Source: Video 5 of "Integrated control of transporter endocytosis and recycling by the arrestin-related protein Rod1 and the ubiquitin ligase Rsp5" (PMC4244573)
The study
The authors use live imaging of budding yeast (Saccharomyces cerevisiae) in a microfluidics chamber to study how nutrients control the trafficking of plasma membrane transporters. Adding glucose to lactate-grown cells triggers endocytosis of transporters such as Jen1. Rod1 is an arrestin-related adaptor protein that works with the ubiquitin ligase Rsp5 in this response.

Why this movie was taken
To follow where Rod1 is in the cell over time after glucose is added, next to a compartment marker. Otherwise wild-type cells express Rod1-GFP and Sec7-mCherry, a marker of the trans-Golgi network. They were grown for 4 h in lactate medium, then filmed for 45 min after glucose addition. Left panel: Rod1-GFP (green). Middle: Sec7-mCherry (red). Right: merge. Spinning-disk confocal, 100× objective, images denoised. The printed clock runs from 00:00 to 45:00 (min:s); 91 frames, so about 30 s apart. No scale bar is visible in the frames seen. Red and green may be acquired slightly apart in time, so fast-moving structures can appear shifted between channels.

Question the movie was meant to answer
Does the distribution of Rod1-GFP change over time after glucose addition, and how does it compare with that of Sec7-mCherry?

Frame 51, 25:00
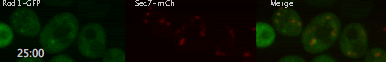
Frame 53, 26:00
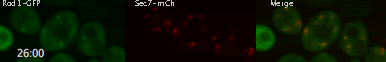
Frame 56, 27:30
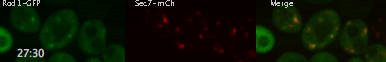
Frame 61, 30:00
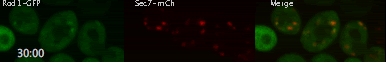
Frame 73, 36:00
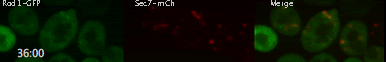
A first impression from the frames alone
Rod1-bearing trans-Golgi cisternae shift to the future bud pole several minutes before the bud is visible. Seen: from about 7 to 23 min most strong Rod1-GFP/Sec7 structures in the middle cell lie on the side facing the left cell or along the bottom (07:00, 11:30, 13:00, 16:30, 19:00, 23:00). From about 24:00-25:30 the brightest group lies more often at the opposite upper end (25:30, 27:00, 28:00, 30:00, 32:00, 34:30, 37:00, 39:30). The outline becomes pointed there only at about 31 min. The shift is not total: strong structures return to the old side at 25:00 and 33:00. Known: secretion polarises toward a bud site in budding yeast. Inference: cell polarity may reposition the Golgi membrane that Rod1 works on, so late Rod1 recruitment could be tied to cell-cycle re-entry after glucose as well as to transporter clearance. The notes describe clustering at the tip only after the shape changed.

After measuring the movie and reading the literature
Brightest Golgi spots shift to one budding end
In one yeast cell the brightest Golgi spots, with Rod1 on them, shift from one end to the end where a bud grows, but the clear preference for that end appears only at about the time the end starts to lengthen, and the cause was not tested.

The tests that would show the cause (z-stacks, a polarity marker, an actin block, many cells) cannot be run on these movies. The switch described here is seen in one cell, and in 0 of 1 further dated bud emergences.

After glucose, Rod1 joins late-Golgi cisternae marked by Sec7. The first reader saw these pass, in the middle cell, from the side facing the left cell to the opposite end several minutes before a bud appeared there.

The move is real in that cell. The bud-side half holds 7-16% of above-threshold Sec7 signal from 7 to 20 min, 45% at 25-26.5 min, 58% at 27-28.5 min and 74% at 37-39.5 min; Rod1 follows. It is the bright cisternae that change ends: the share of all puncta stays at or below the cytoplasm share until 40 min.

The timing claim weakens. A large vacuole first fills much of the bud-side half; it contracts and centres at about 21-24 min, and the bud-side share of cytoplasm rises from 0.30 to 0.48. Up to 26.5 min Sec7 only catches up with that share. Preference beyond it first shows at 27-30 min (5 of 6 frames) and holds in 28 of 30 frames from 30 to 45 min. The tip starts to lengthen at about 24-26 min and is pointed by about 30 min. One measure goes the other way: Rod1, not Sec7, exceeded its cytoplasm share at 24-26.5 min. The early far-side bias was also stronger than the vacuole explains, so earlier polarity is not excluded.

Rod1 per Sec7 was somewhat higher on the bud side before 28 min and lower after 31 min, so Rod1 as a mere passenger is inferred, not shown.

Controls give caution. The unbudded left cell's bright puncta drift the opposite way (0.81 to 0.20), and it holds a sideways bias for much of the movie; swings per cell length are similar in all three cells. Along the bud axis, 0 of 2 neighbours keep a bias. The right cell's vacuole changes at the same minutes and the field shifts at frames 52-57, so focus may contribute.

In Video 4 one cell buds at about 41 min. Its Rod1 puncta lean to that side from 12 min, without a switch, and less after budding. A cell with no bud noticed kept Rod1 puncta as long, against a tie between late Rod1 and budding.

The paper does not discuss Golgi position before budding; Figure 3D ends at 5 min. That late Golgi gathers at growth sites is recalled; the classic papers were not found. I judge this a single-cell case of probable ordinary polarisation, mixed with vacuole rearrangement.

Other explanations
1. Polarity draws cisternae to the pole several minutes before any outline change (first reader): about 20%. For: drift begins at about 19-22 min; Rod1 excess at 24-26.5 min; Video 4 c2 leans early. Against: Sec7 only reaches the cytoplasm share by 26.5 min; preference first shows at 27-30 min, with or after tip lengthening. Needed test (polarity marker, actin block, many cells): cannot be run here.

2. Change of plane or tilt: about 10% as full cause, likely a contributor. For: the right cell's vacuole outline also changes at about 21.5-22.5 min, the left cell moves up at 22-30 min, the field shifts at frames 52-57. Against: the bias grows to 45 min. Needed test (z-stack): cannot be run.

3. Wandering of cisternae in one cell: about 10%. For: the unbudded left cell's bright-puncta share runs from 0.81 to 0.20; largest swings per cell length 0.67 (mid), 0.52 (left), 0.61 (right); the left cell also holds a lasting sideways bias, about 1.2-3.4 px net of cytoplasm from 7 to 40 min. Against: along the bud axis after 30 min, 0 of 2 neighbours hold a bias (-1.6 to +1.0 px) while the middle cell does. Two neighbours are too few for a null.

4. Late Rod1 recruitment tied to cell-cycle re-entry: not supported. Rod1 load stays 0.05 to 40 min in the budding cell and falls to 0.02 in 2 of 2 unbudded neighbours, which agrees with it, but Sec7 falls in both too (6.05 to 2.14; 4.88 to 2.48). In Video 4 c6, with no bud noticed, keeps load 0.030 at 41-46 min, budding c2 0.020.

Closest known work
Nearest opened: PMC4244573 (source; passages). Same movie and Rod1/Sec7 co-localisation. Left over: the position of the bright cisternae relative to the bud in one cell.

PMC12458367 (passages opened): Sec7 marks late Golgi; secretory vesicles cluster in small buds. Nothing in those passages on pre-bud Golgi position or Rod1.

Not opened, abstract only: PMC9671497 (TGN, Sec4, Myo2 order), PMC6703704 (TGN stages), PMC6221343 (Ldb19/Art1 at TGN).

Recalled, searched for, not found: Rossanese et al. 2001 (late Golgi at sites of polarised growth by actin, Cdc1, Myo2) and Preuss et al. 1992 (Golgi through the cell cycle). Leads only; that the general phenomenon is known rests on memory, not on a paper I opened.

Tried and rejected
First masks leaked into the neighbour, clock digits and lower cell; replaced by an ellipse with moving centre. A check used a fixed centre, so its values from frame 53 include the image shift; its Rod1 excess at 24-26.5 min is reported because it goes against my reading. Tip radius from a fixed centre jumped at frame 53; discarded. Whole-panel registration missed the shift. Watershed of Video 4 merged cells; not used. In a check ellipses are misplaced in frame 1 and c4 drifted to a neighbour; c4 and the first window not used. Onset intervals in a check assume a flat-then-linear shape. Keyframes every 15 frames change texture. Not run: a random-axis null over many cells.

